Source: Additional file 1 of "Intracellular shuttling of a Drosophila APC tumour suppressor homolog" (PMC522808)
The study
The authors use fluorescence recovery after photobleaching (FRAP) in live Drosophila embryos to ask how stably E-APC (dAPC2), a fly relative of the APC tumour suppressor, is associated with the adherens junctions of epithelial cells, compared with structural junction proteins.

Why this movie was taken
It is an example FRAP experiment on GFP-E-APC. It shows a face-on confocal view of the epithelium of a live embryo about 6 hours old (stage 11), expressing GFP-E-APC through the GAL4 system. The single greyscale channel is GFP-E-APC, which outlines cell interfaces. White squares mark the sections of cell interface that were bleached with a laser; they are repositioned over time because the cells move and change shape. The first frame, labelled "Pre", is before bleaching; later frames are after it, about 15 s apart, up to 300 s. By the methods, 30–60 s usually passed between the pre-bleach and post-bleach images. No scale bar is visible in the frames seen.

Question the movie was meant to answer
After GFP-E-APC is bleached at small sections of cell interface, what happens to the fluorescence inside the squares over the next five minutes?

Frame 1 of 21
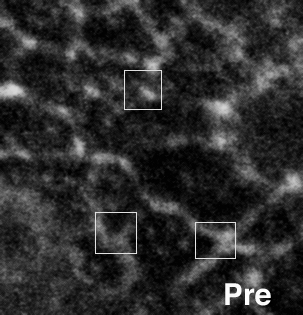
The ectoderm of this stage 11 embryo is a sheet of epithelial cells held together near their apical ends by adherens junctions, where DE-cadherin bridges neighbouring cells and binds Armadillo (β-catenin) and α-catenin inside them. E-APC is a large scaffold protein of the complex that targets Armadillo for destruction. In other work on fly embryos it is enriched at the cortex over a strong cytoplasmic pool (PMC5912785), and actin has been linked to its localization in several settings (PMC5940173). What is uncertain is whether it is built into the junction or only docks there briefly.

Before bleaching, GFP-E-APC already marks cell interfaces, but unevenly: it gathers in patches and at some meeting points between cells, with weaker stretches between them. The cell interiors are dimmer but not empty, consistent with a cytoplasmic pool, although noise and out-of-focus light also contribute. The patchiness may reflect clustered binding sites, or interfaces tilting through the focal plane.

The three marked sites include a clear multicellular vertex, a fainter V-shaped interface and a small isolated patch, all still fluorescent. Where the laser is applied, bleaching should destroy the GFP signal while presumably leaving the protein in place, so any signal that returns must come from unbleached molecules arriving by exchange with cytoplasm or movement along the membrane. Fast return would mean loose binding; persistent darkness, stable anchorage.

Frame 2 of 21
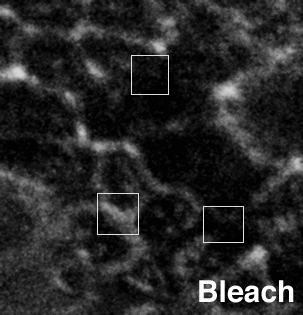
The laser has destroyed most of the GFP signal on E-APC at two marked sites: the multicellular vertex and the small isolated patch fall to about 10–15% of their pre-bleach signal. The interfaces leading to the vertex still fluoresce farther out and stop short of the gap, so the junction has probably not come apart; its E-APC is most likely present but no longer visible. Unbleached protein has not yet refilled either site. The 30–60 s that usually separates the two images includes the bleaching itself, so the time available for refilling is not known.

The third site, the V-shaped interface, remains fluorescent and is even somewhat brighter than before. It is therefore probably an unbleached reference: a failed bleach is possible, but refilling to above the starting level while the other two sites stay dark is unlikely.

Cytoplasm beside the dark sites also looks dimmer. Mobile E-APC may have passed through the beam, but a focal shift could contribute, since the cells moved, several interfaces changed shape and at least one cell interior farther away dimmed too.

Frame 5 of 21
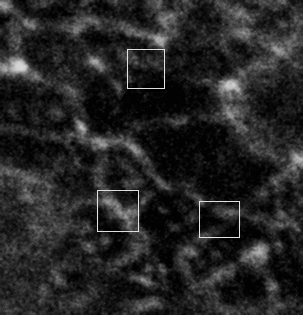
Unbleached GFP-E-APC is starting to repopulate the bleached junctions within about 45 s, which suggests that at least some E-APC turns over rather than being locked in place. At the vertex, a trace of signal at 15 s strengthens into a short streak by 45 s, roughly in line with the interfaces on either side, so E-APC is returning to the cortex rather than filling the area evenly. The isolated patch regains only a faint haze on one side, and both sites remain well below their pre-bleach level.

The V-shaped reference interface does not brighten, so a general rise in signal cannot explain the return. The streak appears inside the vertex site rather than clearly spreading in from one intact end, which slightly favours binding from the cytoplasm over sliding along the membrane, though the noise leaves both open. Refocusing may contribute, because the cells keep shifting and a faint interface between the two bleached sites also becomes clearer.

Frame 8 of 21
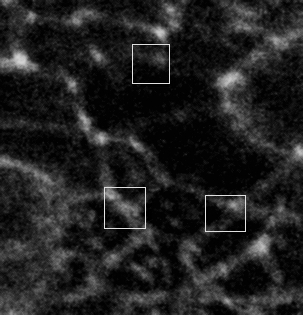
E-APC continues to return to the bleached junctions, though slowly and incompletely. At the multicellular vertex, the short streak persists through 60 and 75 s without clear growth. By 90 s it has condensed into a brighter spot on one side, with a faint second arm beneath it, so the returning protein is occupying the old interface pattern. This fits unbleached E-APC exchanging onto binding sites that survived the bleach. The vertex is still dimmer than nearby unbleached ones.

The isolated patch lags, with only a weak spot by 90 s, perhaps because its local supply of unbleached E-APC is smaller.

The last step is the least secure. Between 75 and 90 s the interface crossing between the two bleached sites nearly vanishes while a curved cell edge elsewhere sharpens, so the tissue probably shifted through focus; that interface's earlier brightening was probably also focal. The V-shaped reference interface shows no matching rise, but the route of return remains unresolved.

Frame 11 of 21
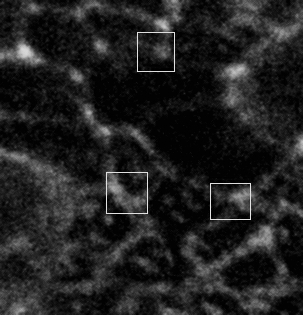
E-APC makes one more clear gain at the bleached vertex by 105 s and then levels off. The spot that appeared at 90 s broadens by 105 s and stays through 135 s at roughly similar strength, within about 10–15% of its pre-bleach brightness, with short arms pointing toward the intact interfaces. Averaged over the whole site, about two thirds of the lost signal is back. Its persistence over four successive images makes a brief focal shift, which I suspected at 90 s, a less likely explanation. The isolated patch also keeps a soft spot, a little clearer than at 90 s and with roughly half of its lost signal regained, though still weaker than the unbleached junction just beside it.

One explanation for the levelling is that a mobile fraction of E-APC has largely exchanged, while the remaining sites are held by bleached molecules that leave slowly. A slow continued rise hidden by noise would look the same so far. The neighbouring unbleached vertex becomes more diffuse and the V-shaped reference bends without clearly brightening, so the persistent signal is not part of a general rise. Continuity with the intact interfaces leaves movement along the membrane possible alongside cytoplasmic exchange.

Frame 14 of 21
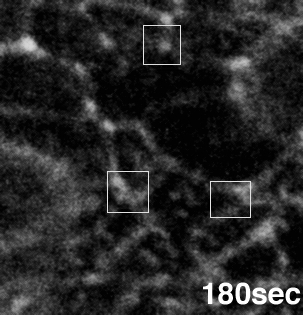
E-APC occupancy is nearly steady at the bleached vertex but still rises at the isolated patch. At the multicellular vertex, the returned GFP-E-APC stays about as strong through 150 and 165 s. By 180 s it lies along short arms that line up with neighbouring interfaces, although the vertex is also shifting and changing shape. The isolated patch brightens and tightens from a soft haze into a small spot that has regained about three quarters of its lost signal by 180 s. It is still dimmer than the junction beside it, as it was before bleaching, but now matches an unbleached isolated patch nearby. Slow further binding is the simplest reading; slightly better focus and a small rise in background haze may add to it.

The V-shaped reference and the adjacent unbleached vertex show no clear rise, so the recovered signal is still largely specific to the bleached sites. Most of the return at the vertex therefore came within roughly the first two minutes, and at the patch within about three. That timing suggests an exchangeable pool of E-APC that rebinds at surviving junctional sites. The remaining shortfall may reflect bleached molecules that leave slowly, or a local pool depleted by the bleach. The frames cannot separate these.

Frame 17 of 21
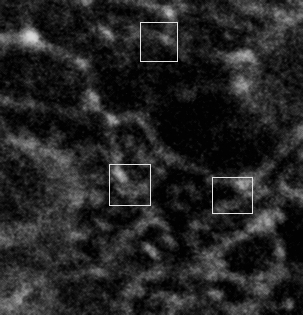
E-APC occupancy at both bleached junctions now holds a plateau from 180 to about 225 s. At the multicellular vertex, the returned GFP-E-APC blurs slightly at 195 s, then gathers again into a compact spot, at 210 s as bright as before bleaching, that meets the intact interface leading away from it, with the fainter second arm still present. Averaged over the whole site the signal only fluctuates, so this shows no clear further binding. The isolated patch stops gaining: it dims slightly and by 225 s is a streak pointing toward the unbleached junction beside it, still holding roughly two thirds of the signal it lost.

The V-shaped reference keeps one bright arm while the other fades, probably because it tilts or shifts through focus as the sheet moves, although slow photobleaching from imaging could contribute. Either effect could mask a small continuing recovery. The lasting signal still favours a pool of E-APC that exchanges at the junction within minutes, but the plateau alone does not prove that the rest is immobile.

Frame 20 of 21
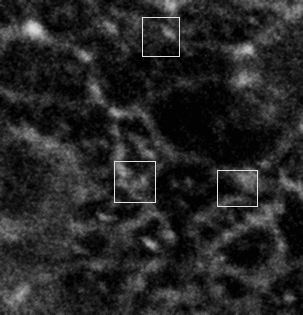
E-APC at the bleached junctions remains at its plateau through about 270 s. At the multicellular vertex, the returned GFP-E-APC spreads into a wedge at 240 s, tightens at 255 s and spreads again, with its second arm still present. This is fluctuation without clear net binding. The isolated patch sharpens into a short streak by 270 s, but is only slightly clearer than before, so slow continued exchange there is possible but not shown.

The unbleached interface of the cell beside the vertex thins and dims, so the vertex now looks closer to its neighbours without having gained E-APC. The V-shaped reference evens out: its bright arm softens while the faded arm becomes visible again. That reappearance favours tilt or focal change over imaging photobleaching as the cause of the earlier fading. With the cells still shifting, small brightness differences cannot separate a truly immobile E-APC fraction from slow exchange.

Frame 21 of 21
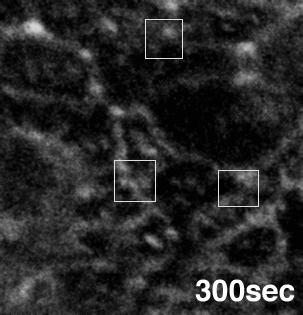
E-APC at the bleached junctions ends the five minutes largely but not fully replenished, with no clear net gain since about 270 s. At the multicellular vertex, the returned GFP-E-APC still forms a wedge where the interfaces meet, though its second arm is more diffuse. The isolated patch softens from a streak to a spot. Each site has regained about 70–75% of the signal it lost, so the patch, which lagged early, has caught up with the vertex. The V-shaped reference stays similar or slightly dimmer, so a general brightening still cannot explain the recovery.

Much of the E-APC at these junctions therefore appears to be replaceable within two to three minutes, probably by exchange with the cytoplasm, though movement along the membrane remains possible. Reoccupation of the old interface pattern suggests that the docking sites outlast individual E-APC molecules. The shortfall may reflect slowly exchanging E-APC or a depleted local pool. It may also be smaller than it looks, because several unbleached interfaces lost 10–40% of their signal after the first post-bleach image, through focus or imaging loss. Two shifting sites give no reliable mobile fraction, and this movie alone cannot show whether E-APC turns over faster than cadherin or the catenins.

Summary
The ectoderm is held together by adherens junctions, where DE-cadherin joins cells and binds catenins. In other work, E-APC acts with Armadillo's destruction complex and is enriched at the cell cortex over a cytoplasmic pool (PMC5912785). Here, GFP-E-APC marked interfaces unevenly before bleaching, with dense patches at some vertices. In the first post-bleach image it fell to about 10–15% at a multicellular vertex and an isolated patch. The V-shaped interface, also boxed, was slightly brighter than before, so it was most likely an unbleached reference.

Unbleached E-APC formed a short streak at the vertex by 45 s and a spot by 90 s, which broadened by 105 s and then levelled off. The patch filled more slowly, from a haze at 45 s to a small spot that levelled off at about three minutes. By the last image each site had regained about 70–75% of its lost signal, although the cells kept moving and both sites varied with shape and focus. Much of the E-APC therefore appears to exchange at these junctions while their pattern persists, probably with a cytoplasmic pool, though movement along the membrane is possible.

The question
Fluorescence returns to most, but not all, of its former level at the two clearly bleached sites, then stays roughly level. The vertex leads: most of its return comes within two minutes, while the patch takes about three, and the two end alike. Compare frame 1 with frame 2 for the loss, frames 5, 8 and 11 for the return, frames 11 and 14 for the patch catching up, and frames 14 to 21 for the plateau.

The movie answers the question partly. It shows recovery, so junctional E-APC is not locked in place over five minutes. It gives no reliable rate or mobile fraction: the signal is noisy, the sheet shifts, unbleached interfaces dim by different amounts, only two sites are informative, and the third square shows no bleach. It also contains no structural junction protein for comparison.

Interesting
1. Several dense, unbleached E-APC patches near vertices last all five minutes. Their scaffolds may be stable while E-APC molecules exchange. Persistence is fairly clear; turnover within these patches is a guess. Bleaching half a patch, with DE-cadherin labelled in a second channel, would test it.

2. The vertex refills sooner than the isolated patch (about three quarters against two fifths of the lost peak signal at 90 s), yet both end at a similar level. The vertex may draw on more cells and connected membrane, so supply rather than the number of exchangeable sites may set the pace. Confidence is low, with one site of each kind and a focal change at 90 s. Bleaching many vertices and isolated patches in tracked z-stacks, with correction for imaging loss, would test it.

3. The large cell bordering the vertex is less than half as bright inside after bleaching and stays dark. Bleaching may have depleted a small, mobile cytoplasmic pool, limiting recovery. Confidence is low, since a cell interior farther from the bleached sites also dims and focus could explain both. Bleaching only cytoplasm and measuring that cell's interior and junctions against neighbours would test it.

